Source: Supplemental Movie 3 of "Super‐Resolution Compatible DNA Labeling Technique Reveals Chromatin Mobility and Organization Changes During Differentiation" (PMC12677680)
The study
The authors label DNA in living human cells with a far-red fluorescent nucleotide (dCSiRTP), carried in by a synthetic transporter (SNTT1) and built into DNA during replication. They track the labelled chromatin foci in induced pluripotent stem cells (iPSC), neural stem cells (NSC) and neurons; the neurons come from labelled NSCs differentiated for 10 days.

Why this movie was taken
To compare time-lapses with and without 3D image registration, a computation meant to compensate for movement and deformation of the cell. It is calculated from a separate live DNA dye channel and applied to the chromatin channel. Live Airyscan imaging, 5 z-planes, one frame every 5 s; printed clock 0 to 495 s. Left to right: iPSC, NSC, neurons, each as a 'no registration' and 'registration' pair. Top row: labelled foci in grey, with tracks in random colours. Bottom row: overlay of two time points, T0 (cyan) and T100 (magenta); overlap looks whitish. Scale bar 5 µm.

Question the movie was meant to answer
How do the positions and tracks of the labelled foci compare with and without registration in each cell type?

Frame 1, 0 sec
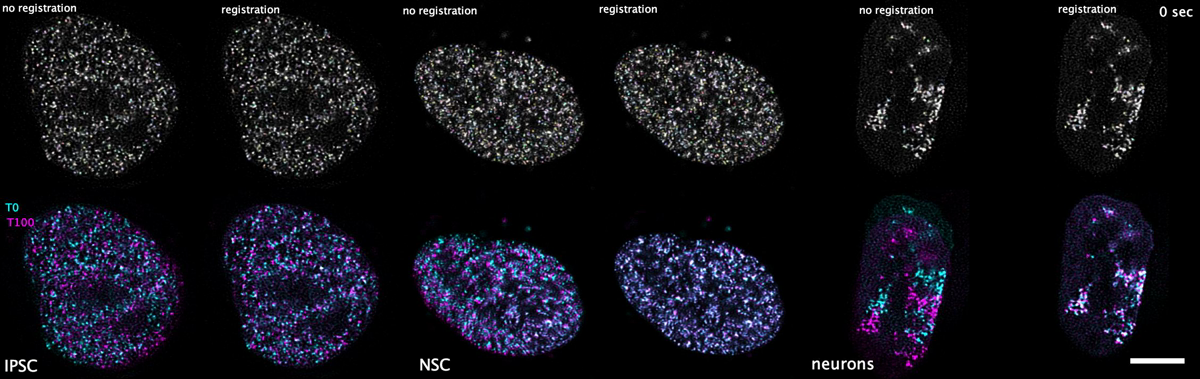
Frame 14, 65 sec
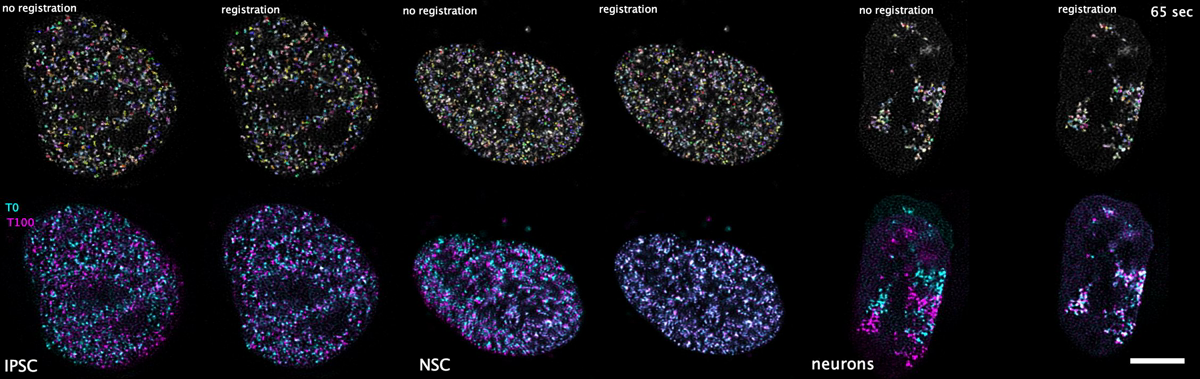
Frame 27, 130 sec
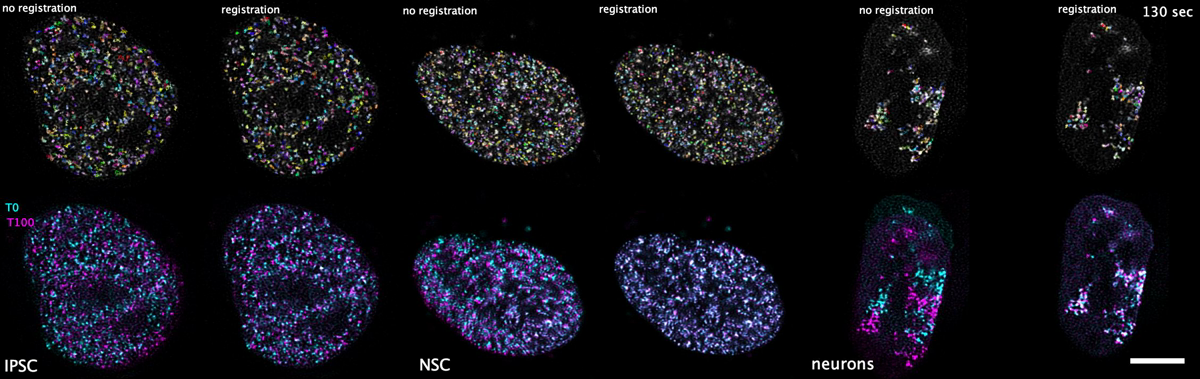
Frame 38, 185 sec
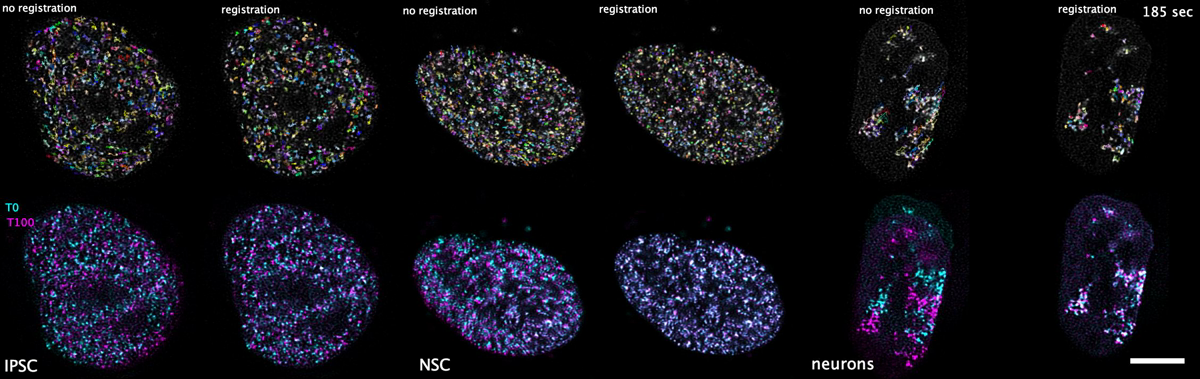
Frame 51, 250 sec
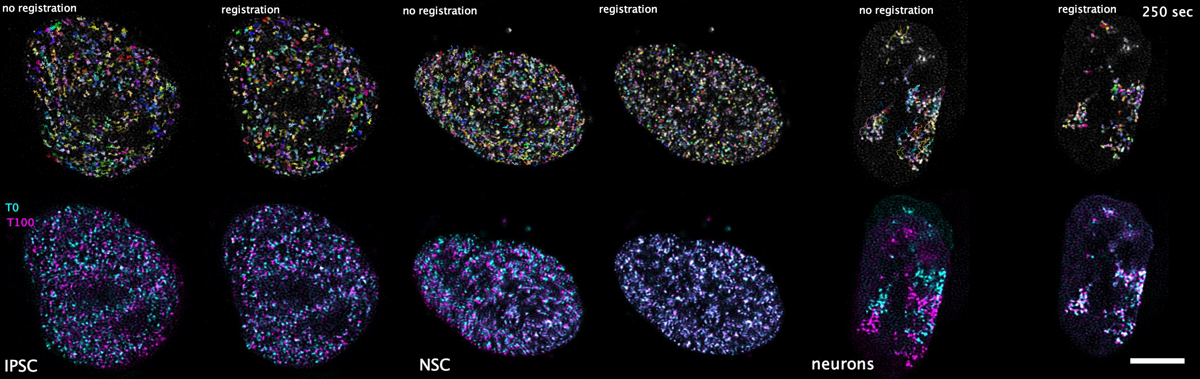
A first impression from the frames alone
Chromatin confinement looks like a step between iPSC and NSC, not a gradual change through to neurons. Seen: after registration most NSC and neuronal foci coincide after about 8 min, while many single iPSC foci stay unmatched and registered iPSC tracks look longer and more irregular. The notes' measurements agree: registered correlation about 0.9 (NSC), 0.8 (neuron) and 0.3 (iPSC), and shared-motion-subtracted regional shifts of about 0.12 µm against 0.03–0.04 µm over 20 s. Groups of iPSC foci return to within about 0.1 µm, so leftover whole-nucleus rotation is a poor explanation. Known: embryonic stem cell chromatin is unusually dynamic and this fades on differentiation. Inference: most of the tightening may occur on leaving pluripotency, with little added by terminal differentiation. Noise, label loss, out-of-plane motion and one nucleus per type could mimic this.

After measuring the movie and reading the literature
Chromatin quiets leaving pluripotency, as paper already plots
Labelled DNA spots wander most in the one stem-cell nucleus shown and less in the one neural stem cell and one neuron; the paper already plots and states this, and these few nuclei cannot show that the change is a single step.

What could not be tested comes first: there is one NSC, one neuron and two live iPSC nuclei in all the movies, no fixed NSC or neuron, and no intermediate day. The movies can show a difference between these nuclei, not a step in differentiation.

That difference is there. In the registered overlays most foci return to the same place after eight minutes in the NSC and neuron, while many in the iPSC do not: correlation 0.93, 0.84 and 0.58, with zero for shifted images. The quoted 0.3 for iPSC is too low.

Movie 2 appears to show the same three nuclei without tracks. Changes in distance between neighbouring foci, which need no registration, were largest in the iPSC (0.033 µm² at 50 s), then the neuron (0.0114), then the NSC (0.0050); one fixed iPSC in Movie 4 gave 0.0023. iPSC label fades most, but fading and adding noise to the NSC hardly changed its value, and brightness matching kept the order. Bleaching and leftover rotation are therefore poor explanations of the iPSC excess; local deformation and motion out of plane remain possible contributors.

Several measurements go against a clean step. The neuron moves about 2.3 times as much as the NSC. The second live iPSC gives 0.0105, level with the neuron at nominal scale. Local block matching at 495 s groups the neuron (0.52) with the iPSCs (0.43, 0.48), away from NSC (0.78), and the DNA dye does likewise. The Movie 4 comparison is itself weak: its bar is described as 50 µm, and texture suggests the scale may be off by 1.15-fold or more.

The pooled data settle novelty. Figure 2G,H plots NSC and neuron close together, neurons slightly higher, and iPSC well above. The text states that NSCs and neurons have similar diffusion rates, and uses this against a cell-cycle explanation. Figure 4E repeats it with radius of gyration, and nuclease accessibility does not differ between NSC and neurons. The paper also calls the decline progressive and draws a wedge through to neurons, a wording its own numbers do not support.

So the proposed finding is the source paper's own result, seen again in its illustrative movie. The cause is not tested here. Variation between iPSC nuclei is a weak lead from two nuclei; S phase is reported to slow chromatin (PMC10617993, abstract only). Low interest.

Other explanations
1. Bleaching, brightness or tracking noise. For: iPSC bleaches most. Against: degradation and brightness-matched tests change little. About 5% as main cause. 
2. Leftover rotation or failed registration. Against: local pair distances need no registration and keep the gap. About 5% as main cause; local nuclear deformation or motion out of 5 thin planes was not excluded and could contribute (about 25%). 
3. Single-nucleus variation. For: 2 live iPSC differ about 3x at nominal scale, less if Movie 4 is mis-scaled. About 50% that this sets the size of the gap in this movie; pooled curves keep the direction. 
4. Cell-cycle mix or label class. For: S phase lowers chromatin motion (PMC10617993, abstract only); neuronal label is clustered. Against: authors note cycling NSC match neurons. Untested in pixels; about 20% contribution. 
5. Scale error between panels. For: the bars conflict. Against: rescaling makes NSC lower still. About 5% for the iPSC/NSC direction; for iPSC 2 versus neuron it is unresolved.

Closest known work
PMC12677680 (source, opened): nearest known; same cells, same measurement, same claim. Nothing is left as new except that the word 'progressive' fits its data poorly. 
PMC13753350 (opened, passages): H1 mobility by FRAP identical in mouse ESC and differentiated ESC; differs in measuring protein binding, not chromatin motion, and points the other way. 
PMC4587738 (opened, passages): cites hyperdynamic chromatin proteins in ESC; no tracked DNA motion. 
PMC10617993 (not opened, abstract): direct DNA labelling and tracking, slower motion in S phase; no differentiation series. 
PMC11227476 (not opened, abstract): DNA mobility across scales. 
Meshorer 2006 could not be opened and the sol-gel differentiation paper cited by the source was not found; both are leads only.

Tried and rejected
First block-shift script returned nothing and was rerun. First pair-MSD runs included static lettering in the iPSC crop, seen as zero medians at long lag; masked in a check, and the Movie 2 iPSC numbers of checks are discarded (a check's Movie 4 live crop also overlapped lettering and is not used). Tracks drawn in Movie 3 were not measured because their colours hide the foci, so the reader's 'longer, more irregular tracks' is unchecked. The reader's 20 s regional shifts and the claim that groups of iPSC foci return to within 0.1 µm were not re-derived. Texture widths did not settle the Movie 4 scale.

